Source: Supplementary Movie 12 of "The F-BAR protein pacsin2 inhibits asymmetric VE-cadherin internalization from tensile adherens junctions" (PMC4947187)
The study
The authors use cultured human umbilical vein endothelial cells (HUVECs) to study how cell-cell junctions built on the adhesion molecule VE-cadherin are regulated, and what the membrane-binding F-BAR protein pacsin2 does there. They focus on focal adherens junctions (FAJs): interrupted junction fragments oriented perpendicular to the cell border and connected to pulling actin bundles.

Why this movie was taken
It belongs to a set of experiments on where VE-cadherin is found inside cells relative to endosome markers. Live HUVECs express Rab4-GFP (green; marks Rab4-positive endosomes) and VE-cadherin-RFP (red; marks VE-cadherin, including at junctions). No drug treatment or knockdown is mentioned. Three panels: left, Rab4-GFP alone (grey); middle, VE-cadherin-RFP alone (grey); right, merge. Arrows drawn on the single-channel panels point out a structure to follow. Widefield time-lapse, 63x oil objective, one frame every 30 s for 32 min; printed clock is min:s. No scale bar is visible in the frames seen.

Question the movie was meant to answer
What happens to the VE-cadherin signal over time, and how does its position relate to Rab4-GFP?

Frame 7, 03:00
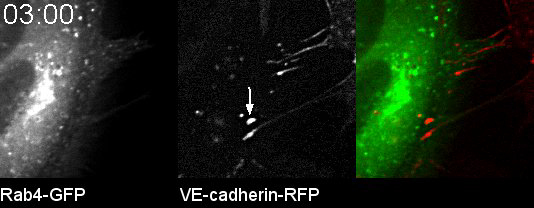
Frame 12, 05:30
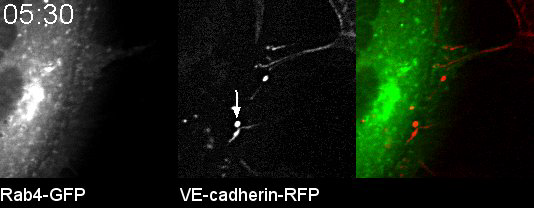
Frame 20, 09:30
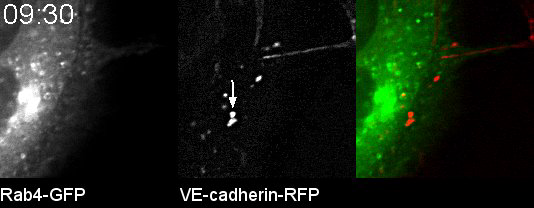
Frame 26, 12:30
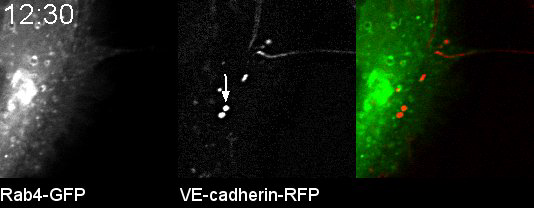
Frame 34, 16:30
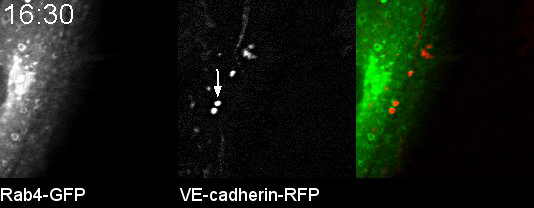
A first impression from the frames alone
Retained junction bodies may carry the neighbour's VE-cadherin and membrane (trans-endocytosis). Frames: the bodies come from contacts spanning two cells, are pulled off as intact bright pieces, and later sit inside a Rab4 outline. Diffuse VE-cadherin-RFP is stronger in the neighbour. Knowledge: transfer of VE-cadherin between endothelial cells is known, as raised in my summary. Inference: a body torn off whole could be a double-membrane structure holding both cells' cadherin in trans, which would explain why it stays compact and bright. The single RFP tag cannot show its origin.

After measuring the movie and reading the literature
Snapped strand joins a cadherin ball
In one event, a thin cadherin-bearing strand joining two separating endothelial cells snaps and its stump merges into a bright ball in one cell, while the ball beside it later gains a Rab4 outline; this fits one cell swallowing a piece of the other, a known behaviour, but the movie cannot show which cell made the cadherin.

The decisive tests are missing: one red tag cannot assign cadherin to a cell, widefield cannot show that a ball is inside, and membranes cannot be counted. The first reader's trans-endocytosis idea is therefore unproven here, and everything below rests on one cell and three bodies.

As two cells part, comb-like VE-cadherin junctions between them shorten into bright balls. Diffuse VE-cadherin-RFP is stronger in the neighbour: 24, against about 9 in the Rab4 cell and 3 in bare gap, and green does not bleed into red. A Rab4-GFP ring appears clearly on one of three bodies, the arrowed one, at frames 34-44 (about 1.4 times background). The lower body's ring is weak before the two touch, and the third body, just as saturated, has none. By frame 64 the pair's ring is no longer measurable.

The movie holds one clue beyond the reader's list. A strand ties the lower body to the neighbour. In frame 9 its red still spans the gap while GFP has vanished from its outer half; in frame 10 it snaps, and the stump merges into the lower body by frames 20-24. This is one of three bodies, and it is not the one with the clear ring.

The simplest reading is that torn neighbour membrane was taken in. Against it, a Rab4-cell fibre lay along the same strand in frames 1-8 and may have dropped below detection; the Rab4 cell has some early red of its own; and a red edge line persists to the end, after the neighbour has left. A GFP-dark core, which foreign cytoplasm might give, was not consistent. Of five other movies, none can test origin. Movie 11 has similar geometry but a red far border on the receiving cell.

The source paper describes Movie 12 as plain internalisation, shows fixed Rab4 rings in Figure 8, and separately measured 9% transfer from neighbours against 81% endocytosis. Sakurai and colleagues already proved VE-cadherin trans-endocytosis in HUVECs with two colours. Later FIB-SEM shows both double-membrane tubes and single-membrane buds at these junctions.

I put neighbour cadherin in the lower body at 0.6 and in the arrowed body at 0.45. What is left as new is one suggestive event linking a snapped strand, a cadherin ball and, less securely, a Rab4 compartment. Two-colour co-culture with Rab4 in the acceptor would settle origin.

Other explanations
(1) One-sided internalisation of the Rab4 cell's own VE-cadherin-RFP (the authors' reading), about 0.4 for the lower body and 0.55 for the arrowed. For: legend, own red signal, persistent edge line, 81% against 9%. Against: merged stump, neighbour about 4x brighter above gap. (2) Retraction fibre of the Rab4 cell with undetected GFP, a route to rival 1, about 0.25. For: GFP fibre in frames 1-8. Against: red reaches and widens into the neighbour lamella in frame 9. (3) Bodies still at the surface or under the cell, about 0.15 for the pair and 0.5 for the third body; widefield has no z. (4) Ring from bleed-through, drift or chance, about 0.05: against, equally saturated third body without ring and random-site controls.

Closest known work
Nearest: PMC3946293 (opened), VE-cadherin trans-endocytosis in HUVECs with two-colour proof of origin, actomyosin-driven pulling, transfer of catenins and cytosol, partial Rab5, Rab7 and Rab11 overlap, double bilayer proposed. Left as new here: only one event of a strand snapping and merging, beside a body that gains a Rab4 ring, without proof of origin. PMC4947187 (source, opened): 9% transfer, not tied to Movie 12. PMC13404086 (opened): FIB-SEM of these junctions as double-membrane tubes wrapped by the follower cell, but with single-membrane buds on the internalising side, so it supports both readings. PMC5557494 (opened): claudin cross-over endocytosis in double-membrane vesicles, Rab4 stained. PMC8110786 (opened): no trans-endocytosis passage found. Hayer 2016: met only as a citation, not opened.

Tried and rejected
GFP-dark core as foreign cytoplasm: lower body 0.69 of background at frames 10-15 (3% of controls as low), but 0.88 at frames 16-21 (57% of controls as low) and arrowed body 1.11, so inconsistent. Fixed-line strand profiles gave near-zero or negative red contrast on outer segments in several frames; the ridge search picks maxima and is biased upward, so frame 12 serves as its noise level. Late lamella red (3.1-3.2) not used because the box lies near or beyond the moved cell edge; the perinuclear box is contaminated by bodies in frames 30-39. Automated tracks of the two bodies coincide after about frame 45. Movie 11 puncta counts at frame 56 are noise.

